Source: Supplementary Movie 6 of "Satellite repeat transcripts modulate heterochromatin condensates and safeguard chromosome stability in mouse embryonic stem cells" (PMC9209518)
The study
The authors use live imaging and photobleaching in mouse embryonic stem cells (E14 line) to ask whether noncoding RNA transcribed from major satellite repeats (MSR) influences chromocenters, the nuclear clusters of constitutive heterochromatin. They deplete the RNA with LNA-DNA gapmers; a GFP-sequence gapmer is the control.

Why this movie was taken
It is a FRAP (fluorescence recovery after photobleaching) recording of a heterochromatin protein. The cells stably express mEos3.2-HaloTag-HP1α (green), which reports where HP1α protein is, and were transfected with the control GFP gapmer. Single-panel spinning-disk confocal view at 37 °C. After baseline images, a 488 nm pulse is aimed at a small 10 × 10 region around one chromocenter and at a control nuclear region; the targets are not labelled in the supplied frames. The file has 62 frames. Timing is unsure: the methods give two baseline images at 1 s intervals, then one every 5 s for 61 s, which does not match 62 frames. No clock or scale bar is visible in the supplied frames.

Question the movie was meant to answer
How does HP1α fluorescence at a chromocenter behave over time after photobleaching in control-treated cells?

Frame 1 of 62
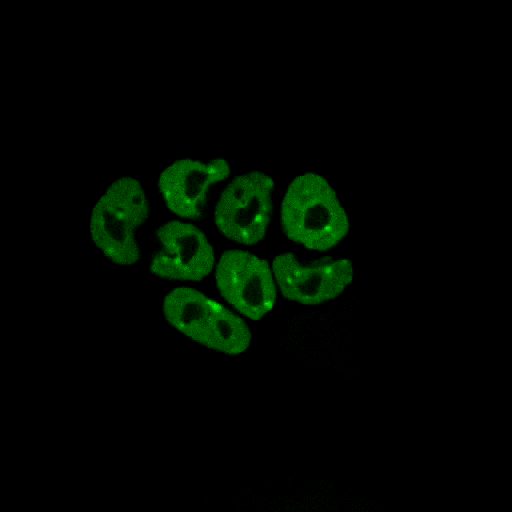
HP1α in these eight embryonic stem cell nuclei is split between a large nucleoplasmic pool and a smaller pool concentrated at chromocenters, where pericentromeric major satellite repeats from several chromosomes cluster. From other work, HP1α dimers recognise H3K9me3 through their chromodomains and bridge nucleosomes through their chromoshadow domains, while the hinge can bind nucleic acids, including RNA. Individual molecules typically bind only briefly, so a chromocenter can persist while its HP1α is constantly replaced.

The tagged HP1α fills each nucleus and forms one to a few compact foci in this optical section, many beside nucleoli or near the nuclear edge, both common sites for heterochromatin. Nucleoli stand out as large regions with little HP1α. The foci are only moderately enriched over the nucleoplasm, leaving abundant HP1α available for exchange; this fits the relatively open chromatin of pluripotent cells, though tagged-protein expression may add to the diffuse pool.

Bleaching will destroy fluorescence locally, probably without removing the protein, so recovery will report unbleached HP1α moving in as bleached molecules leave. The GFP gapmer should leave satellite RNA intact, making this the reference behaviour. No focus is evidently bleached yet, consistent with baseline, although one frame cannot establish mobility.

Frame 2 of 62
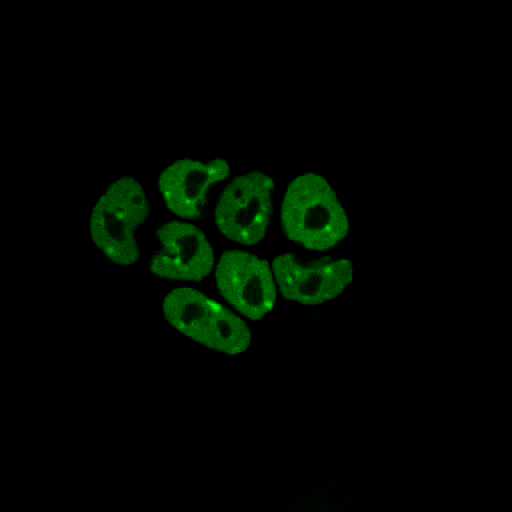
HP1α holds its steady-state distribution across this interval: chromocenters stay enriched beside the same nucleoli and nuclear edges, and the surrounding nucleoplasmic pool remains the same to within about 1%. That fits the second baseline image, with binding and release balanced so that individual molecules may turn over without changing the total at a focus. Unbleached frames cannot reveal that exchange, because arriving and departing HP1α look identical.

Individual foci waver by up to about a tenth, some upward and some downward. The inner member of the close pair in the nucleus with the concave upper edge is slightly fainter, while foci in the large left-hand and lobed upper nuclei are slightly brighter. Changes in both directions point to noise or small chromatin movements rather than HP1α loss, and they set how small a later change can be trusted. The lack of general dimming also suggests that imaging itself has bleached little so far, which gives a usable reference for later recovery.

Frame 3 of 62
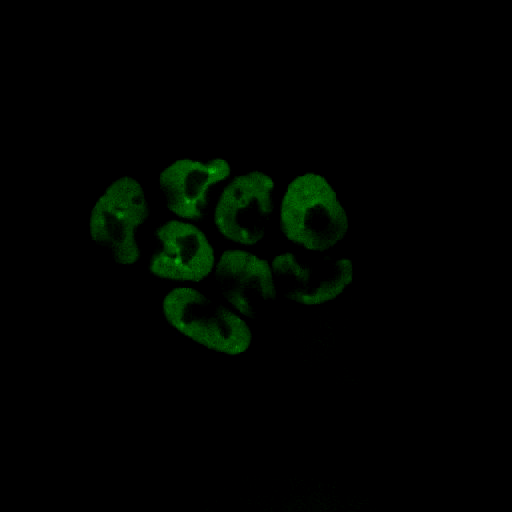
HP1α has now lost its fluorescence locally in seven of the eight nuclei, so the pulse fell in this interval. Targeted chromocenters have gone dark together with much of the nucleoplasm around them. The lower central and concave nuclei each carry two dark zones, and both zones in each took out foci seen before the pulse. The protein is probably still bound there, but invisible.

The zones are far wider than a focus and fade gradually at their edges, probably from spread of the laser light plus HP1α diffusing through the beam. The graded signal toward the far side shows that the nuclear pool has not yet mixed. Those two nuclei have lost roughly 70% of their total signal in this section, so few fluorescent molecules remain to refill them. Several untargeted chromocenters persist. The untargeted nucleus beside the large left-hand one has no dark zone but dims evenly by about an eighth, probably from stray pulse light. It remains a reference, and part of the loss elsewhere may share that cause. Recovery cannot yet be judged.

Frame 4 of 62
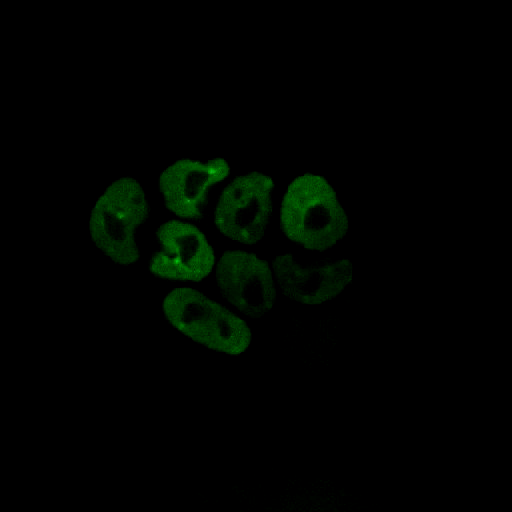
HP1α is remixing within each bleached nucleus, though only partly after this one interval, whether that is 1 or 5 s. The dark zones fill while the previously brighter parts of the same nuclei dim. The contrast between the two shrinks to about a quarter of its starting value in the concave nucleus, 40% in the lower central nucleus and 70% in the upper right one, which is still clearly dimmer on its bleached side. Redistribution of surviving fluorescent molecules explains this better than new protein or imaging loss, since the unbleached nucleus does not dim. Nucleoli are again outlined because HP1α has returned around them but remains sparse inside.

The surviving foci in the two dimmest nuclei have also faded, suggesting that bound HP1α is exchanging with a pool now rich in bleached molecules. Targeted chromocenters are already somewhat brighter than the nucleoplasm just around them, about 1.2- to 2.4-fold, so rebinding probably starts while the pool is still mixing, although all remain far below their former brightness. The low level in the two dimmest nuclei, about a quarter of baseline, reflects lost fluorophores, not necessarily immobile HP1α.

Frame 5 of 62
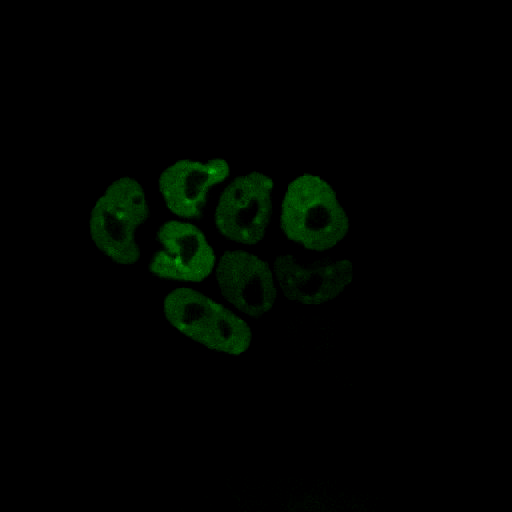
HP1α is re-enriching at chromocenters while the nucleoplasm is still refilling, so diffusion and rebinding overlap. In the upper right nucleus, a compact focus stands out at the lower margin of the nucleolus, on the side that is still depleted. Its neighbour regains one beside its large nucleolus, and the elongated nucleus shows one at its edge between the two nucleoli. Unbleached HP1α is probably diffusing in and binding sites that bleached molecules vacate, so the heterochromatin scaffold stayed in place while its HP1α turned over.

The upper right nucleus is more even, its brighter side having dimmed as its depleted side filled, but about half of its original gradient remains; the other bleached nuclei retain roughly an eighth to two-fifths. The concave nucleus shows faint foci over a very low pool, suggesting that binding sites still concentrate the few surviving fluorophores, and the lower-edge focus of the lower central nucleus probably starts to rise too, though noise is considerable in both. The unbleached nucleus changes little, which argues against a general brightness shift.

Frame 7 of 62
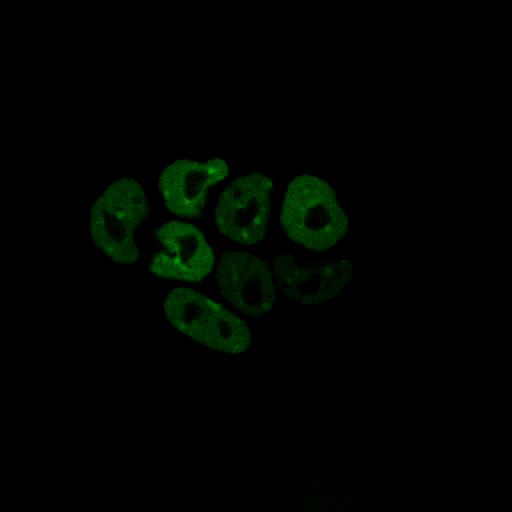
HP1α is still accumulating at targeted chromocenters, which brighten by about a fifth to a third over these two intervals, while mixing of the nucleoplasm nears its end; less than a third of the original gradient is left even in the upper right nucleus. About half the lost enrichment returns by roughly two intervals after the pulse, so recovery probably reflects both arrival of fluorescent HP1α and release of bleached molecules from their sites. In the nucleus left of the upper right one, the focus beside the large nucleolus brightens step by step. The elongated nucleus strengthens its edge focus between the two nucleoli, and the large left-hand nucleus gains a more compact spot near its lower edge.

The lower central nucleus now shows clearer weak foci at its lower edge and on the far side of its nucleolus. Even its small surviving pool is being concentrated, as expected if bleaching left the binding sites intact.

Untargeted foci in bleached nuclei move the other way: the opposite-edge focus of the elongated nucleus loses about a fifth, and others beyond the bleach zones dim less. Gain at bleached foci with loss at spared ones in the same nuclei is what exchange through a shared pool predicts.

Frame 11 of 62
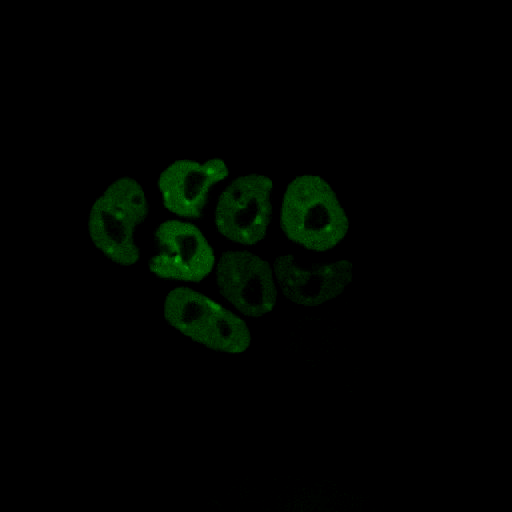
HP1α is nearing a new steady distribution. Recovery has slowed at most chromocenters, probably because arriving fluorescent molecules are coming into balance with those leaving. The upper right nucleus, which mixed most slowly, gains most: its focus at the nucleolar margin brightens by about a quarter. The edge focus in the lobed upper nucleus and the edge focus between the elongated nucleus's nucleoli gain somewhat less. Foci in the nucleus left of the upper right one mostly hold, so much of the visible exchange there has already happened.

The lower central and concave nuclei remain dim while keeping weak foci. Their lost fluorophores are not being replaced noticeably by synthesis or import, so each nucleus redistributes an almost fixed surviving pool. Recovery must therefore be judged against that pool, not just the starting brightness.

The opposite-edge focus in the elongated nucleus, spared by the pulse, now holds near its pre-pulse enrichment over the dimmer pool. Spared foci in the large left-hand and lobed nuclei have likewise fallen toward theirs. This fits spared heterochromatin trading fluorescent HP1α for bleached molecules until it matches its nucleus.

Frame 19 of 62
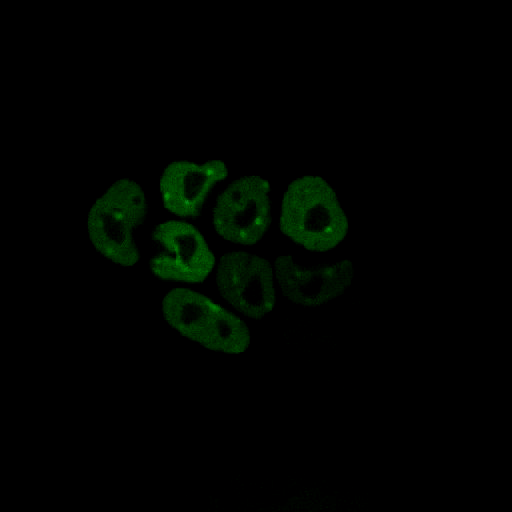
HP1α at targeted chromocenters completes its recovery relative to the nucleoplasm. The foci at the upper right nucleus's nucleolar margin, beside its neighbour's nucleolus and near the large left-hand nucleus's lower edge are again about as enriched as before the pulse, and the elongated nucleus's edge focus comes within about a tenth. All nuclei, including the unbleached one, dim by about 5% or less, which suggests slow imaging loss rather than HP1α release. The lower central nucleus still concentrates its few surviving fluorophores, with a slightly more distinct focus on the far side of its nucleolus. The elongated nucleus's opposite-edge focus falls below its pre-pulse enrichment, which exchange alone would not do, so that chromocenter is probably leaving the optical section.

The clearest change is mechanical and occurs in the unbleached nucleus. Its cleft opens wider, and the compact focus at the cleft's inner end stretches into a thin, dimmer band between cleft and nucleolus, mostly late in the interval. The chromocenter was probably deformed or tilted as the nucleus changed shape, or partly left the optical section. Bleaching did not cause this, so a focus's brightness can change without altered HP1α binding. That limits how literally small gains or losses elsewhere can be read.

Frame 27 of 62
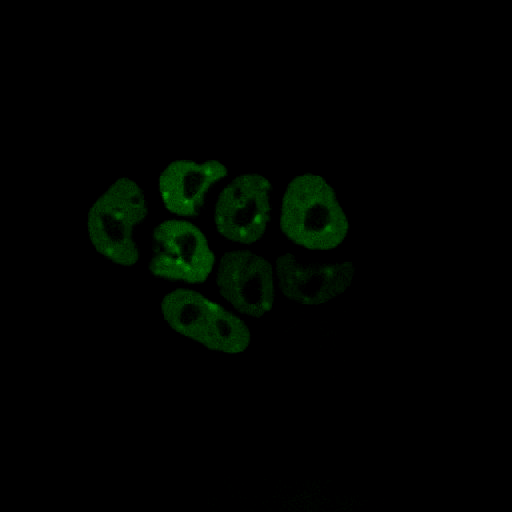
HP1α binding and release remain near balance in the bleached nuclei. The two main foci in the nucleus left of the upper right one and the upper right nucleus's nucleolar focus keep their enrichment. The lower central nucleus's far-side focus becomes less distinct again, so its earlier gain was probably flicker or a focus shift rather than continuing recovery.

Nuclear shape changes in two nuclei. The lower central nucleus opens a narrow groove in its upper edge by the first few frames of this interval, and it stays open, so a bleached nucleus indents as well. The unbleached nucleus keeps reshaping around its cleft. The thin HP1α band thickens and resolves into compact foci, one at the cleft's inner end and another along the nucleolar margin, while the inner cleft narrows and partly fills with dim signal. Heterochromatin there was therefore probably tilted, bent or partly out of section earlier, not dispersed. New HP1α recruitment could also brighten these foci, but the accompanying shape change favours movement of existing chromatin, perhaps driven by cytoskeletal forces on the nuclear envelope.

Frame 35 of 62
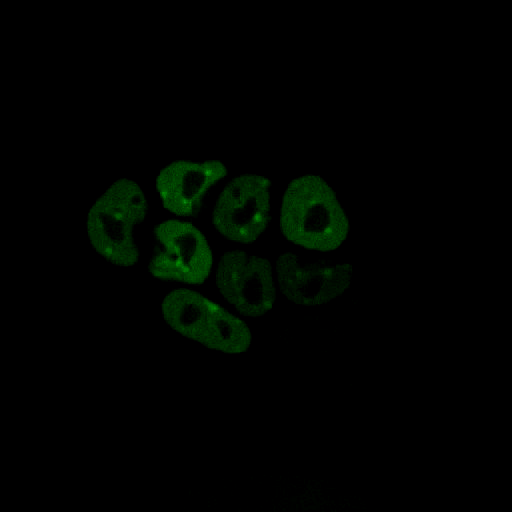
HP1α exchange remains close to balance in the bleached nuclei: the two main foci in the nucleus left of the upper right one and the upper right nucleus's nucleolar focus hold, and the two dimmest nuclei stay dim, still showing no noticeable replacement of lost fluorophores. A second, weaker focus strengthens across the same upper right nucleolus. That margin kept most of its fluorescence through the pulse, so this cannot be delayed recovery; a chromocenter moving into the optical section is more likely.

Nuclear shape is changing more than HP1α binding. The lower central nucleus's groove deepens into an open notch in its upper edge. In the unbleached nucleus, the inner cleft becomes a small dark pocket pressed against its focus, while the nucleolus tapers toward the neighbouring foci and the HP1α-rich strip between them narrows. Heterochromatin there is probably being carried and squeezed by the deforming envelope, since its foci persist. Because a bleached and an unbleached nucleus both reshape, bleaching is not required for it.

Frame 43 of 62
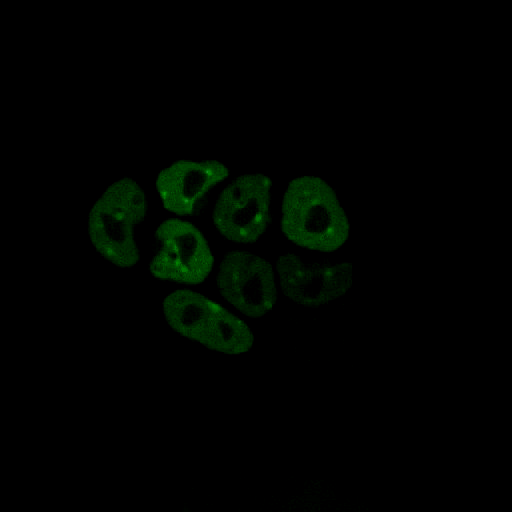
HP1α stays at its exchange plateau in the bleached nuclei. The two main foci in the nucleus left of the upper right one hold, and the two dimmest nuclei remain dim but still concentrate their few surviving fluorophores at weak foci. The upper right nucleus keeps its second focus across the nucleolus, so that is probably a real chromocenter that moved into the section rather than flicker.

Nuclear shape change proves reversible. The lower central nucleus gradually loses the notch in its upper edge and becomes smoothly rounded, as if a local indentation relaxed or left the optical section. In the unbleached nucleus, HP1α-containing nucleoplasm fills much of the space between the cleft's mouth and its inner pocket, leaving the pocket more enclosed. HP1α-rich heterochromatin becomes clearer above the pocket, while the foci below persist. Probably the fold tilted or closed in this plane and carried chromatin with it, since binding elsewhere barely changes.

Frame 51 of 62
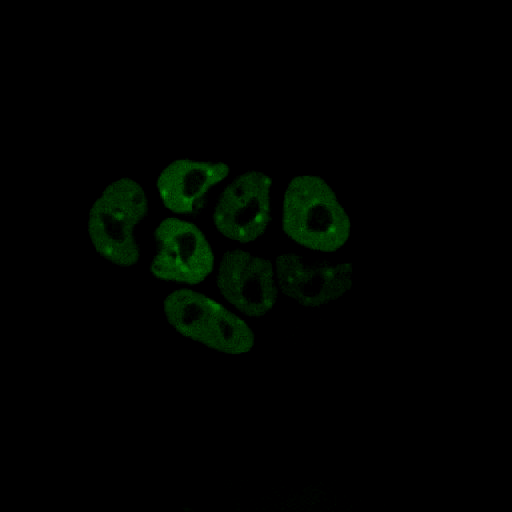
HP1α remains at its exchange plateau: the two main foci in the nucleus left of the upper right one hold, the upper right nucleus keeps its nucleolar focus, and the nucleoplasm dims only as slowly as in the unbleached nucleus. The two dimmest nuclei still gain no obvious fluorescence.

Individual weak foci shift in different directions, which points to chromocenters moving through the optical section more than to a change in HP1α affinity. In the concave nucleus, the inner member of the close pair fades while its outer partner becomes clearer. In the nucleus left of the upper right one, a focus near the far edge wavers upward by less than a tenth; it was spared by the pulse, so this is not late recovery.

The lower central nucleus forms a notch in its upper edge again, so its envelope probably indents repeatedly, or tilts in and out of this plane. In the unbleached nucleus, the pocket becomes less dark and the heterochromatin above it less distinct, while the foci below persist. The fold is probably still shifting, carrying chromatin with it.

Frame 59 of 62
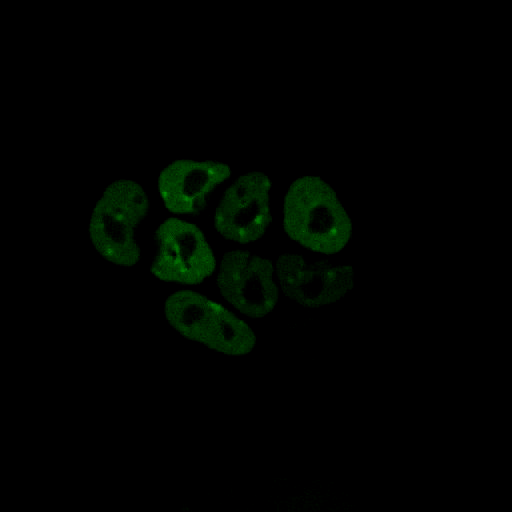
HP1α remains at its exchange plateau. The two main foci in the nucleus left of the upper right one and the upper right nucleus's nucleolar focus persist, and the two dimmest nuclei stay dim. The upper right nucleus's second focus weakens again, as expected if that chromocenter drifts back out of the optical section, though flicker contributes. The far-edge focus of its neighbour shows no change beyond flicker.

The unbleached nucleus keeps deforming. Its pocket darkens again early in the interval and stays open, while HP1α-rich heterochromatin forms a more continuous thin strip between pocket and nucleolus. Later the nucleolus extends a narrow tip to the lower focus. Fold, heterochromatin and nucleolus probably shift together as a mechanically linked unit, although a tilt could give the same view. The lower central nucleus's upper notch grows shallower mid-interval and is deeper again at its end, while its weak foci persist, so its heterochromatin stays condensed as the envelope indents.

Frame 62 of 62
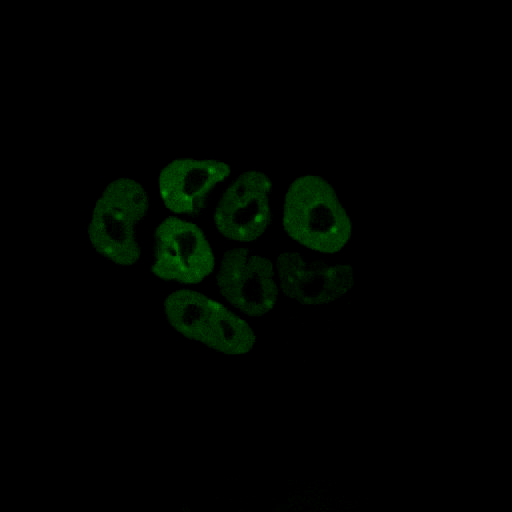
HP1α ends the recording at its exchange plateau. The two main foci in the nucleus left of the upper right one and the upper right nucleus's nucleolar focus persist over a nearly unchanged nucleoplasm. In the lower central nucleus, the lower-edge focus sharpens and stays clearer in the last frames while the pool around it remains dim, though it has been this enriched before. A chromocenter shifting within the optical section probably explains this better than a late wave of rebinding.

The unbleached nucleus keeps its pocket and the adjoining heterochromatin strip, while the nucleolar tip becomes more continuous toward the lower focus, so the fold still seems to be reshaping both.

Overall, control-treated cells show HP1α remixing in the nucleoplasm over a few frames while it re-enriches at lasting chromocenters, with spared foci fading in exchange. Relative to the surviving nucleoplasmic pool, most targeted chromocenters regain their pre-pulse enrichment, so no large immobile fraction is evident; a small one could hide in focus drift and noise. Satellite RNA's role needs the depleted cells for comparison.

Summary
HP1α in these stem cell nuclei is shared between a mobile nucleoplasmic pool and chromocenters, whose binding sites probably hold each molecule only briefly. Frames 1-2 show the balanced state, and the pulse falls between frames 2 and 3, darkening targeted chromocenters and nearby nucleoplasm in seven of eight nuclei; the eighth dims evenly by about an eighth. From frame 4 surviving fluorescent HP1α remixes, mostly by frames 7-9 and slowest in the upper right nucleus. Rebinding overlaps with this: targeted chromocenters already exceed their immediate surroundings at frame 4, strengthen through frames 5-11 and plateau by about frame 19. Spared foci in the same nuclei fade meanwhile, as exchange through a shared pool predicts. The plateau lasts to frame 62, with fluctuations that probably reflect noise and chromocenters drifting through the section.

Binding sites therefore persisted while their HP1α was replaced. The two dimmest nuclei never regained brightness but still formed weak foci. Real times are uncertain. One-second spacing would fit 62 frames in 61 s and give half-times near 2 s; five-second spacing would make the movie about 5 min and give roughly 8-13 s, close to the 7-11 s reported for GFP-HP1α in synchronised mouse fibroblasts (PMC2701926). The frames alone cannot decide.

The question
The movie answers this largely. In control-treated cells, HP1α fluorescence at targeted chromocenters drops sharply (frame 3), begins to return while the nucleoplasm refills (frame 4), regains half its enrichment about two intervals after the pulse, rises through frame 11, and then plateaus (frames 19-62). The upper right nucleus and its neighbour show this best.

Absolute brightness does not recover, especially in the lower central and concave nuclei, because fluorophores were lost from each whole nucleus. Relative to the surviving nucleoplasmic pool, most targeted chromocenters return to about their pre-pulse enrichment, so most chromocenter HP1α is exchangeable. A small immobile fraction could hide in noise and drift, and half-times need a confirmed time base. In the study's control movie of a satellite-DNA-binding TALE protein, the bleached chromocenter recovers far more slowly, staying well below its starting level over 300 frames, which fits HP1α exchanging on a lasting scaffold. Any effect of satellite RNA needs the depleted cells.

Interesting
1. The unbleached nucleus has visibly reshaped its cleft by frame 19, and heterochromatin and nucleolus shift with it. They may be mechanically coupled to the envelope. Confidence is moderate for deformation, low for coupling, because tilt could mimic it. Test with 3D imaging of lamin, HP1α and a nucleolar marker, with actin or microtubule inhibitors.

2. The lower central nucleus opens an upper notch by about frame 21, nearly loses it by frames 41-43, and regains it, deepest again at the end. Its envelope may be pushed repeatedly by the cytoskeleton or a neighbour. Confidence is moderate that the outline changes, low on cause. Test with 3D envelope and cytoskeleton imaging, without bleaching.

3. The two dimmest nuclei stay at about a quarter of baseline after frame 4. All nuclei, including the unbleached one, then lose a further 15-20% by frame 62, probably from imaging, so import and synthesis seem to add little fluorescent HP1α on this timescale. Confidence is fairly high for the persistence, moderate for the explanation. Test by bleaching a whole nucleus and following it longer, with and without blocked translation. A fixed-cell control should check whether mEos3.2 recovers from dark states.

